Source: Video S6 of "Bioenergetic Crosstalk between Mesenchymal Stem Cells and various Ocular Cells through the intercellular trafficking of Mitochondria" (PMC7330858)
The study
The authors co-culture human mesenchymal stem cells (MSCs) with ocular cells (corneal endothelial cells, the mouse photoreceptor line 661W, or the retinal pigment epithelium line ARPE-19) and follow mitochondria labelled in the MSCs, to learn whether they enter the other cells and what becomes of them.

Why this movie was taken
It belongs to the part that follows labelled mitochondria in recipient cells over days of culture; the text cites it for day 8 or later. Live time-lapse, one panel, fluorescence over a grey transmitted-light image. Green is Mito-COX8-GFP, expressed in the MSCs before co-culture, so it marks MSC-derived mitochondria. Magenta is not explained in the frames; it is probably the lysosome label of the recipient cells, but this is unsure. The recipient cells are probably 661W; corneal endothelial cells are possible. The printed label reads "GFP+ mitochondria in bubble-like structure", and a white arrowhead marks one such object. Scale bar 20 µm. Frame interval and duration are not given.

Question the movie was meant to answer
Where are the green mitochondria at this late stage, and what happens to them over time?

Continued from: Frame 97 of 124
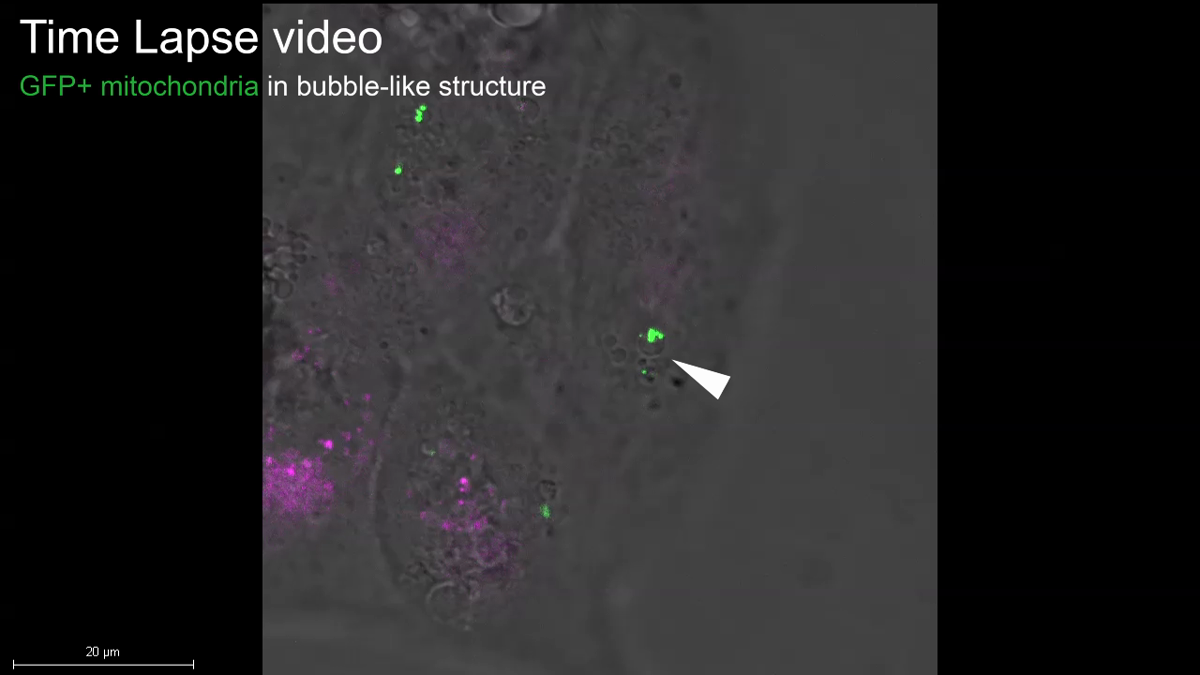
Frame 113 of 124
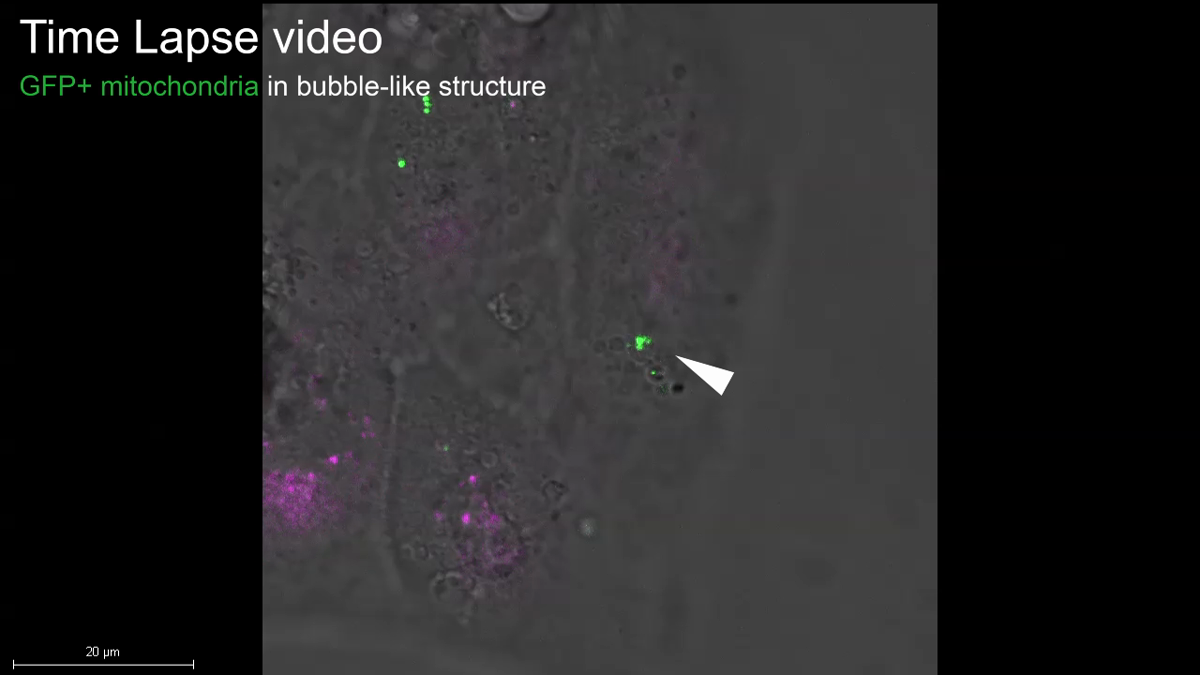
The lower MSC-derived mitochondrial body probably breaks away from the recipient cell's margin, or stretches its tether. For most of the interval it stays beside its GFP-free neighbour, fading to haze and then returning as a bright, two-lobed spot. Late on, it is gone from there, and a pale, rounded body with only a trace of GFP lies about 4 µm away, toward the cell-free area, while the neighbour barely moves. The abrupt shift suits drift out of focus better than digestion. This weakens my view that the cell holds the pair firmly, although the pale body could be different floating material.

The arrowed cluster moves about 1.5 µm toward the GFP-free bodies, while the smaller GFP vesicle's speck moves about 1 µm the other way, as a flexible attachment would allow. The cluster stays bright, but its wall is now too faint to confirm enclosure. The upper doublet resolves into three beads in a row, probably by turning, since it had lobes before. A punctum sits beside the weak speck inside the punctate cell, but contact without overlap does not show lysosomal delivery.

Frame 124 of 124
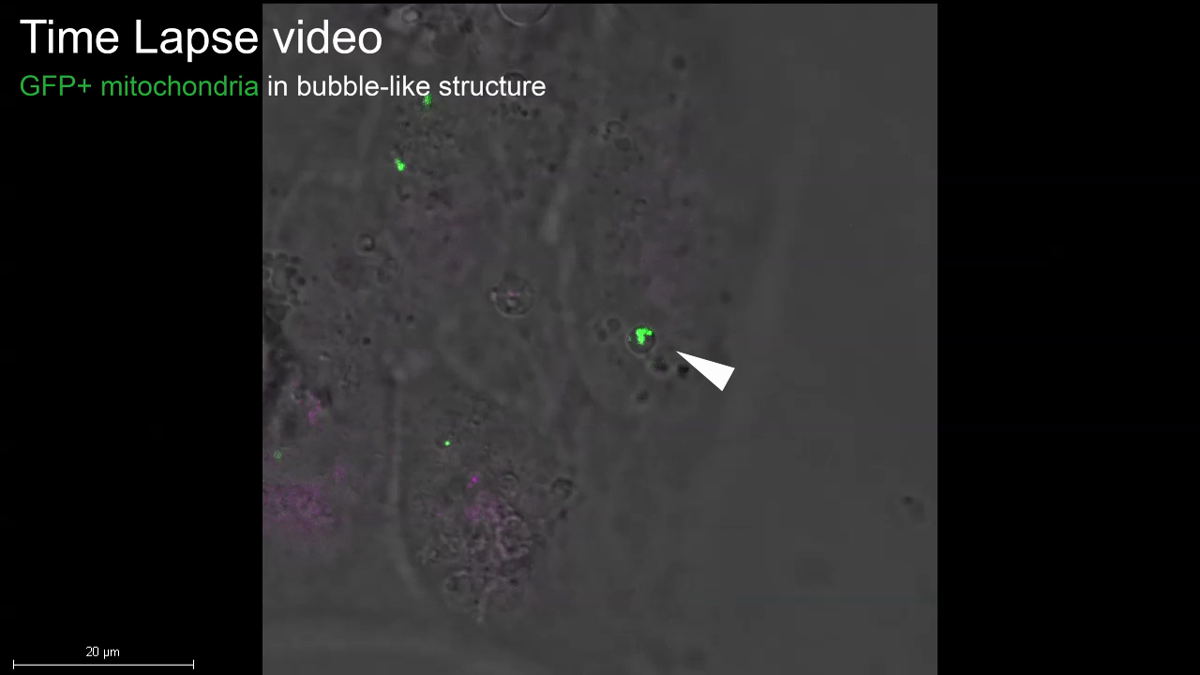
The lower MSC-derived mitochondrial body probably leaves the cell layer. Its pale remnant moves stepwise into the cell-free area, repeatedly carrying a diffuse GFP trace that moves with it, until it lies about 20 µm from its starting point and then disappears, while its former GFP-free neighbour stays at the recipient cell's margin. This favours detachment over a stretched tether, though whether the cell expelled it or it came loose from the surface is unknown.

The arrowed vesicle stays. Its wall is clear again, enclosing a bright, lobed cluster, so its fading earlier was not rupture. When the puncta sharpen, its cluster dims and a dark body near the smaller GFP vesicle shows diffuse GFP, so donated material in this group lies at several depths. The speck inside the punctate cell brightens when the puncta blur and almost vanishes when they sharpen, again placing it at another depth.

Marker-positive material shows briefly inside the central GFP-free vesicle at the depth where the arrowed cluster is sharp. That vesicle bore marker granules at the start, so it probably holds other cell contents, perhaps lysosomes, that come into focus again. The marker has by now faded strongly across the culture, so its absence around the arrowed cluster means less than it did early on. At the end, most donated mitochondria persist as separate GFP-bright clumps, with no visible network fusion or lysosomal delivery.

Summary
GFP made in the MSCs and targeted to the mitochondrial matrix reports donated mitochondria among the recipient cells. Host cells could merge these mitochondria into their network, degrade them through lysosomes, or expel them. Because the frame interval is unknown, times are frame numbers. From frame 1, donated mitochondria appear as a few separate, compact clumps. The arrowed clump occupies a round vesicle about 3 µm wide. It changes outline and seat along the wall, probably by rolling, and remains bright through frame 124, although its GFP signal falls by roughly a quarter to a third while an upper body keeps its own. Between frames 33 and 49 a loose vesicle floats away while the arrowed one barely moves, so the latter is probably held by the cell layer. Between frames 49 and 65 a smaller GFP vesicle closes in on it, and the two then move together. The lower clump repeatedly fades and returns (frames 44–111), which suits movement through focus better than digestion. It then probably detaches, leaving as a pale body with a GFP trace that disappears by frame 124. An isolated speck inside the punctate cell fades from frame 45 and recovers by the end. The second marker, probably lysosomal as in the study's companion movies, never clearly encloses a GFP clump.

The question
The movie answers this partly. Frames 1, 5, 49, 81 and 124 clearly show one clump of MSC-derived mitochondria persisting in a round vesicle, with other GFP bodies scattered separately among the cells. No network fusion or lysosomal delivery is visible. In other work, GFP on mitochondria is quenched once they reach lysosomes (PMC6961211), so the bright clumps are probably not in acidic lysosomes. A slow loss from the arrowed clump is not excluded, because its GFP falls gradually and depth, bleaching and clump rotation are not separated. Frames 112–124 suggest that one body leaves the layer, but the arrowed vesicle is never seen being released. Whether that vesicle lies inside a cell or on its surface is unresolved, because cell borders are faint and there is only one focal plane. Expulsion is therefore possible but not shown. The second marker fades strongly after frame 5, so its absence around GFP counts most in the early frames. The unknown duration also limits conclusions about long-term fate.

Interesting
The clump usually sits against the vesicle wall, although the side changes (frames 5, 81, 124). It could adhere to the membrane while the vesicle rolls. Confidence is low to moderate; fast three-dimensional imaging with a membrane dye, followed by electron microscopy, would test it.

Similar vesicles lack GFP, and one carries marker-positive material at frames 1–3 and again at 119–124. The recipient cells may package or shed other contents too, through stress, cell death or a disposal route. Confidence is moderate that vesicles need no donated mitochondria and low for the cause. MSC-free cultures, host-mitochondria and lysosome labels, and annexin V would help.

The lower GFP body stays near a GFP-free vesicle, swings around it, then departs alone (frames 5–124). A tether may have broken, by active expulsion or simple loosening. Confidence is moderate for departure and low for a tether. Membrane labelling, a membrane-impermeant dye, and gentle washing would distinguish internal from surface-bound bodies.

The isolated speck dims beside lysosome-like puncta and comes back (frames 45–124). Movement in depth is likelier than a reversible pH change, with moderate confidence. A pH-resistant second tag on the donated mitochondria would separate the two.

